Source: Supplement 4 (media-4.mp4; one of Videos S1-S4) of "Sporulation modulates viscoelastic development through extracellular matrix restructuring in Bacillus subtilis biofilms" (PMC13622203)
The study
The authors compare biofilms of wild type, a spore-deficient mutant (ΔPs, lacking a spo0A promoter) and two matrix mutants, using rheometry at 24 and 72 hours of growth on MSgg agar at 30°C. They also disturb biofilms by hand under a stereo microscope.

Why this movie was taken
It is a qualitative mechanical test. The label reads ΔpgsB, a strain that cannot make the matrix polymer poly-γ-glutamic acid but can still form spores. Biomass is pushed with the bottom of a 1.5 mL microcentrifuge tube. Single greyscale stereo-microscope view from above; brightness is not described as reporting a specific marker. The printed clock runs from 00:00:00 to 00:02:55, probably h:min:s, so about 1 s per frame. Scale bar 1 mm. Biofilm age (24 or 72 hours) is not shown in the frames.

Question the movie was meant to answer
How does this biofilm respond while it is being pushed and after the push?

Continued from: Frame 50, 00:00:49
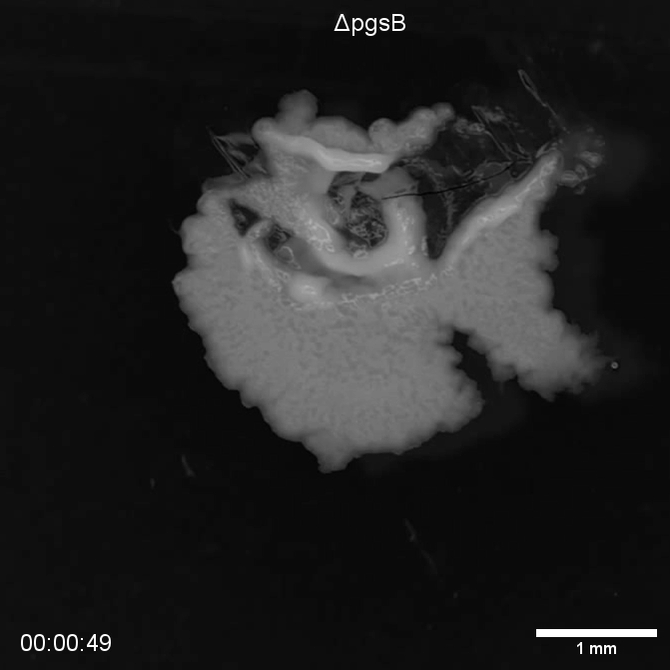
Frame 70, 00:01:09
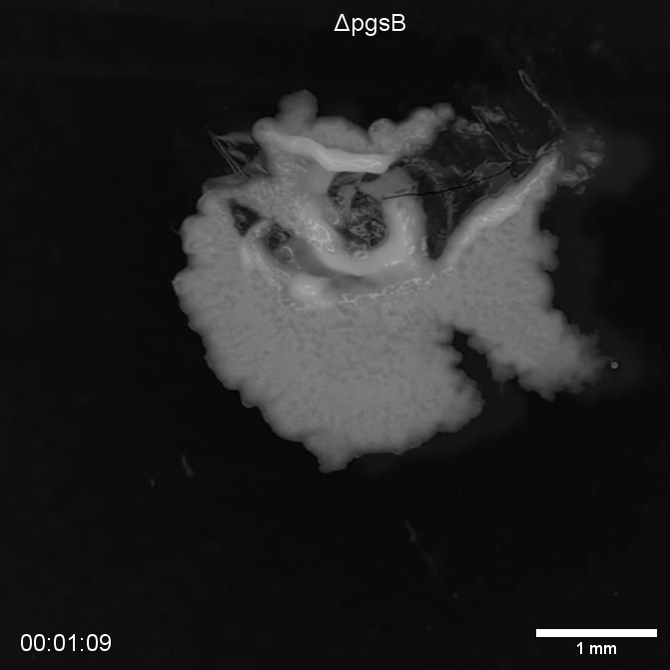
The ΔpgsB biofilm changes shape almost imperceptibly over these 20 seconds, so its thick matrix has now held most of the imposed deformation for about 55 seconds without load. The U-shaped fold, pit margin and gaps stay within a few micrometres of their places relative to the undisturbed lobes. The furrow ridge still creeps toward the pit, but by only about 3 µm, so its rate has roughly halved to 0.1 to 0.15 µm per second.

A drift that slows with time fits viscoelastic relaxation approaching a limit better than free flow, although a slump that is coming to rest would look similar. The film at the tip of the raised edge is still, and the smear beyond it has stopped fading. Gravity and surface tension therefore move the rearranged network by only about 0.01 mm in a minute, and only where it is least supported, even without poly-γ-glutamic acid. Whether spores contribute to this stiffness cannot be judged here, because this movie offers no strain comparison.

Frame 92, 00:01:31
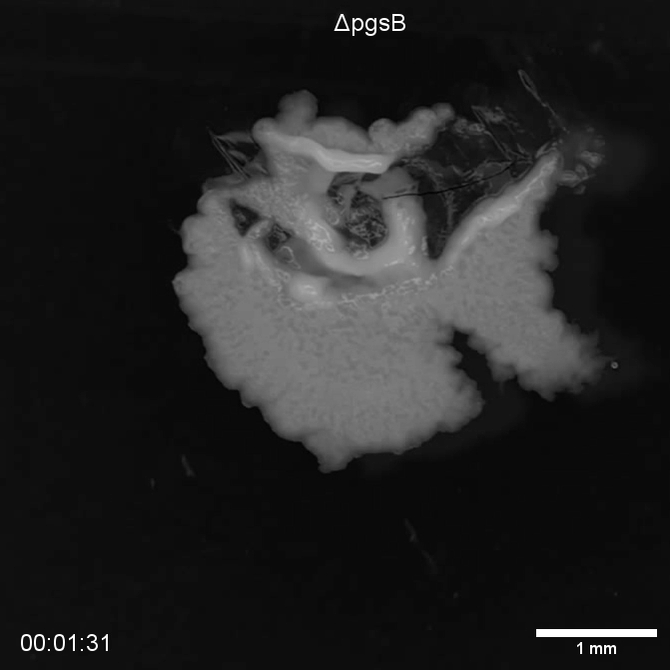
The ΔpgsB biofilm shows no obvious change of shape over these 22 seconds, so its thick matrix has now kept most of the imposed deformation for about 77 seconds without load. The U-shaped fold, gaps and raised edge stay within a few micrometres of their places relative to the undisturbed lobes. The furrow ridge creeps only about 2 µm further, near 0.1 µm per second, and now lies roughly 14 µm closer to the pit than just after the push. A small loss of height could escape this view from above.

The film at the drawn-out tip also stays put, so its early retreat was a short-lived relaxation rather than the start of bulk recoil. Glints in the pit and along the base of the fold barely alter, so little liquid is still moving. Cell growth and new matrix secretion would probably need far longer to refill the gaps, so this near-stillness reports the passive mechanics of the existing network, not a failure to repair.

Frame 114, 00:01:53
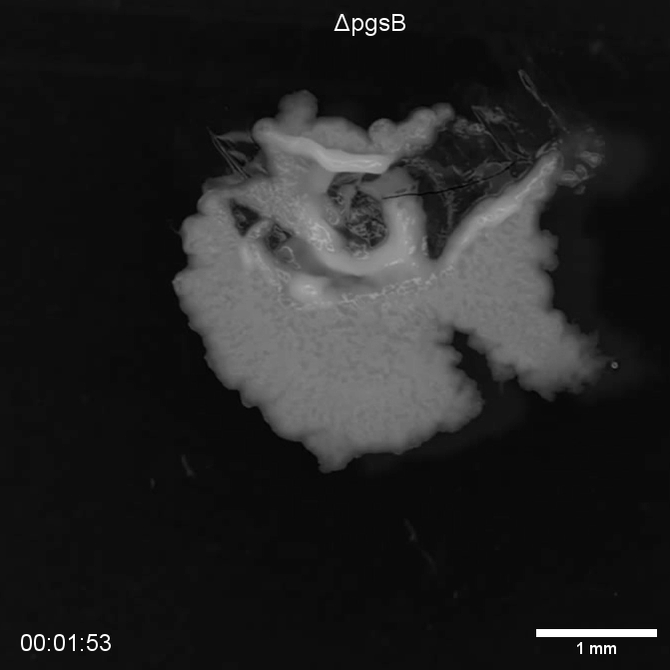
The ΔpgsB biofilm shows no obvious change of shape over these 22 seconds, so its thick matrix has now kept most of the imposed deformation for about 99 seconds without load. The U-shaped fold, raised edge and gaps stay within a few micrometres of their places relative to the undisturbed lobes, and the pit does not refill. The furrow ridge drifts another 1 to 2 µm toward the pit, slower again. The outer margin of the lobe just behind it has moved the same way by only about 4 µm, so the strain fades across the strip of biomass that the furrow left standing.

Any elastic stress left in the network is therefore small, or strongly resisted. That fits a yield-stress solid with a slow viscoelastic component, although a very viscous material would look similar over this time. No biomass spreads onto the scraped surface either, which suggests that the cells remain bound in matrix, though single cells moving there could not be resolved.

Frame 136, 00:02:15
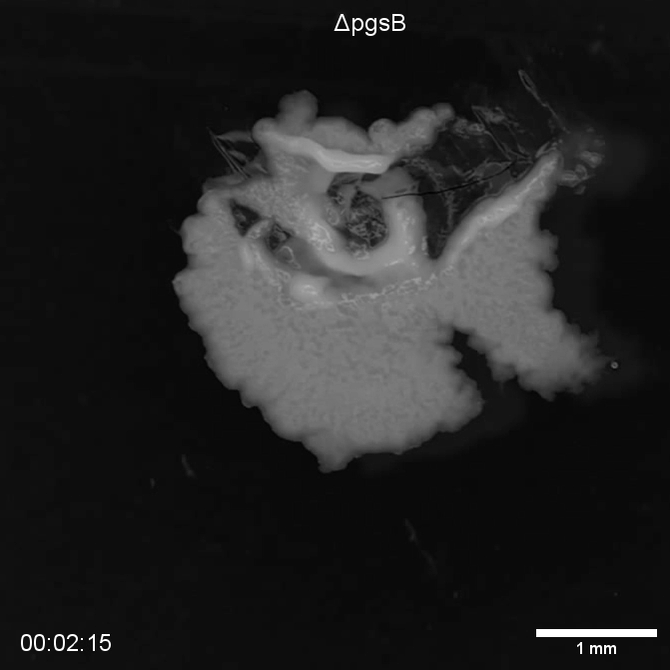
The ΔpgsB biofilm shows no obvious change of shape over these 22 seconds, so its thick matrix has now kept most of the imposed deformation for about two minutes without load. The U-shaped fold and pit margin stay within a few micrometres of their places relative to the undisturbed lobes, and the furrow ridge moves only about 2 to 3 µm further toward the pit.

The narrow bridge of biomass between the furrow's two dark gaps, only about 0.1 mm across, also persists without visibly thinning, snapping or spreading. A freely flowing liquid would be expected to round up or level at that size, so the cells there are probably still held by a cohesive matrix, although adhesion to the agar beneath could also pin the bridge. Glints at the base of the fold barely alter, so little surface liquid is still moving. Creep is therefore confined mainly to the poorly supported ridge and is nearly too slow to detect from above.

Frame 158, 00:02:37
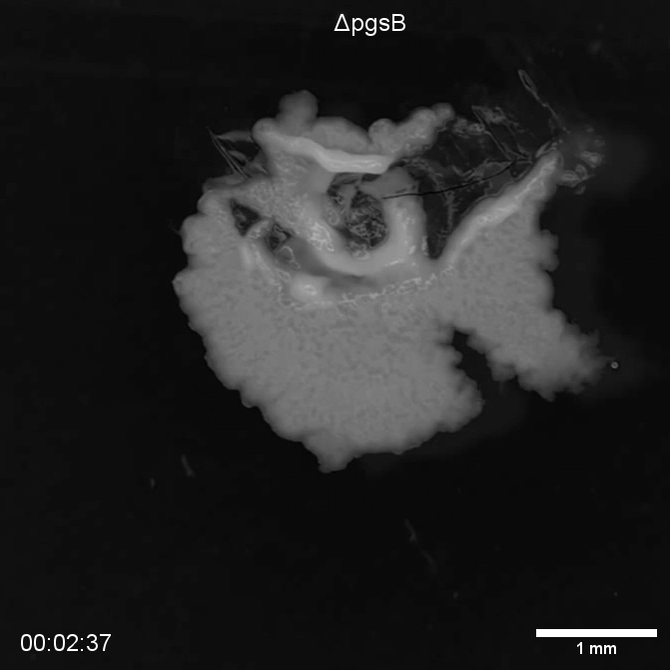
The ΔpgsB biofilm shows no obvious change of shape over these 22 seconds, so its thick matrix has now kept most of the imposed deformation for nearly two and a half minutes without load. The U-shaped fold, pit margin and narrow bridge stay within a few micrometres of their places relative to the undisturbed lobes. The furrow ridge advances only about 1 µm further, roughly 0.05 µm per second, against about 0.3 µm per second soon after the push.

The boundary between displaced and undisturbed biomass also stays sharp. The intact lobes on the ragged side of the furrow keep their fine surface texture, with no new cracks or wrinkles, so no residual stress is visibly spreading into them. Plastic rearrangement probably dissipated most of the work of the push. Biofilms commonly have viscoelastic relaxation times near 18 minutes [PMC8352988], so further slow creep remains possible. The remaining matrix is sufficient to hold this shape without poly-γ-glutamic acid, but whether losing that polymer made the biofilm stiffer or less elastic needs the wild-type comparison.

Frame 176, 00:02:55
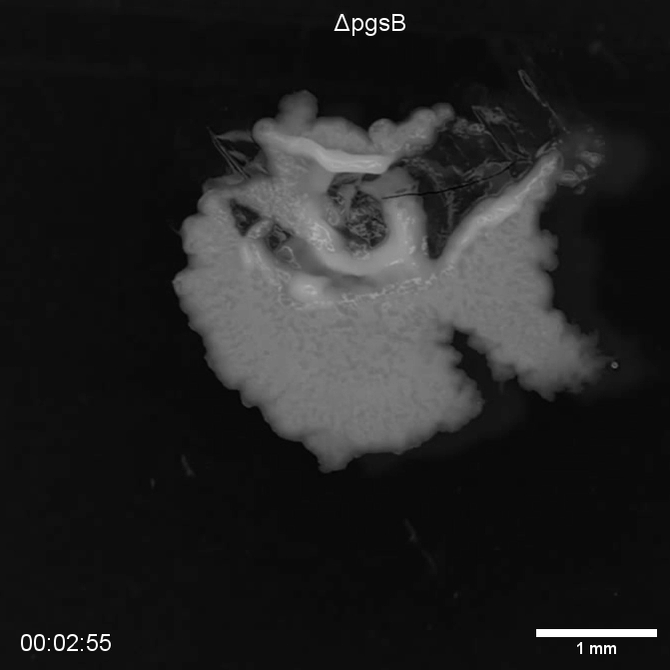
The ΔpgsB biofilm shows no obvious change of shape over these last 18 seconds, so its thick matrix has kept most of the imposed deformation for about 2 min 40 s without load. The U-shaped fold, pit margin and narrow bridge stay within a few micrometres of their places relative to the undisturbed lobes, and the furrow ridge has all but stopped after creeping about 0.02 mm toward the pit in total.

Across the movie, the biomass yielded where it was pressed, piling into cohesive ridges while tearing and detaching from the support, and the distant lobes were spared. Afterwards liquid films settled within about ten to fifteen seconds, and the ridge gave a slow, decelerating response worth only a few percent of the furrow's width. In related work, ΔpgsB biofilms stayed intact in water, whereas biofilms lacking exopolysaccharide dissolved [PMC12934947], so the exopolysaccharide gel probably bears the load here. It seems to have rearranged plastically and then held below its yield stress. Sub-second recoil behind the tube and creep over many minutes remain untested. With unmeasured force, this movie alone cannot credit the response to lost poly-γ-glutamic acid or to spores.

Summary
A Bacillus subtilis biofilm is a community of cells bound by secreted matrix. ΔpgsB lacks poly-γ-glutamic acid, which draws water into biofilms, but keeps the exopolysaccharide that cross-links them into a gel [PMC12934947]; that gel, with TasA fibres, probably carries the load here. At rest and during a plate shift (00:00–00:08), the lobed biomass held its shape. By 00:09 the tube had opened a central pit. From 00:10 to 00:13 further strokes cleared a patch, broke the margin, ploughed a furrow and piled biomass into continuous ridges. The mass tore and partly left the support, yet stayed cohesive, and lobes away from the tool's path kept their shape. Once the tube was gone (00:14), the thick folds, ridges and gaps stayed within about 0.02 mm of their places until 02:55. Within that limit, the free end of the furrow ridge crept about 0.02 mm back toward the pit, ever more slowly. A thin film beyond the raised edge withdrew by about 0.1 mm, mostly by 00:19, and wet surfaces stopped changing by about 00:28. The matrix therefore probably behaves as a soft plastic solid with a small, slow viscoelastic response.

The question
The movie answers this partly. During pushing, the biofilm yields locally, piles up, tears and detaches (00:09–00:13). Afterwards it keeps the imposed shape, with no refilling of the pit and only slight creep over about 2 min 40 s (compare 00:14, 01:09 and 02:55). The loading itself is less clear, because the tube hides the contact and moves between frames about 1 s apart, so faster recoil could be missed, and creep over many minutes is untested. In single companion movies from the same study, the wild type's hole lost about a fifth of its dark area after the push, mostly within 40 s, and ΔepsA-O biomass flowed by more than 0.1 mm, whereas spore-deficient ΔPs held its shape about as well as ΔpgsB. That suggests that exopolysaccharide resists flow, while poly-γ-glutamic acid may make biomass more fluid. But force was unmeasured, age is not shown and each strain has one movie, so neither the polymer nor the spores can be credited firmly.

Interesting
First, failure differed by site: the patch was cleared nearly to the support (00:10), whereas grey biomass covered much of the furrow floor (00:12). Adhesion may be weaker than cohesion in places, or the pressure differed. I am moderately sure of the contrast and unsure of its cause; force-controlled scraping with stained matrix and cells would test it.

Second, relaxation had two speeds. Films retreated and drained within seconds (00:14–00:28), while the furrow ridge crept at about 0.3 µm per second at first and about 0.05 by the end. I am fairly confident of both motions. The creep may be delayed elastic recovery or slumping of a poorly supported edge; side-view imaging with beads embedded in the biomass would separate them.

Third, a faint halo beyond the rim moves with the biofilm (00:00, 00:14, 02:55). It lies on the same side in the companion movies of the other strains, and the tube has a faint double on that side too. It is therefore more likely a reflection or scattered light than a liquid film wetted by surfactin or a thin layer of cells. Confidence is moderate; rotating the plate under fixed illumination would decide.

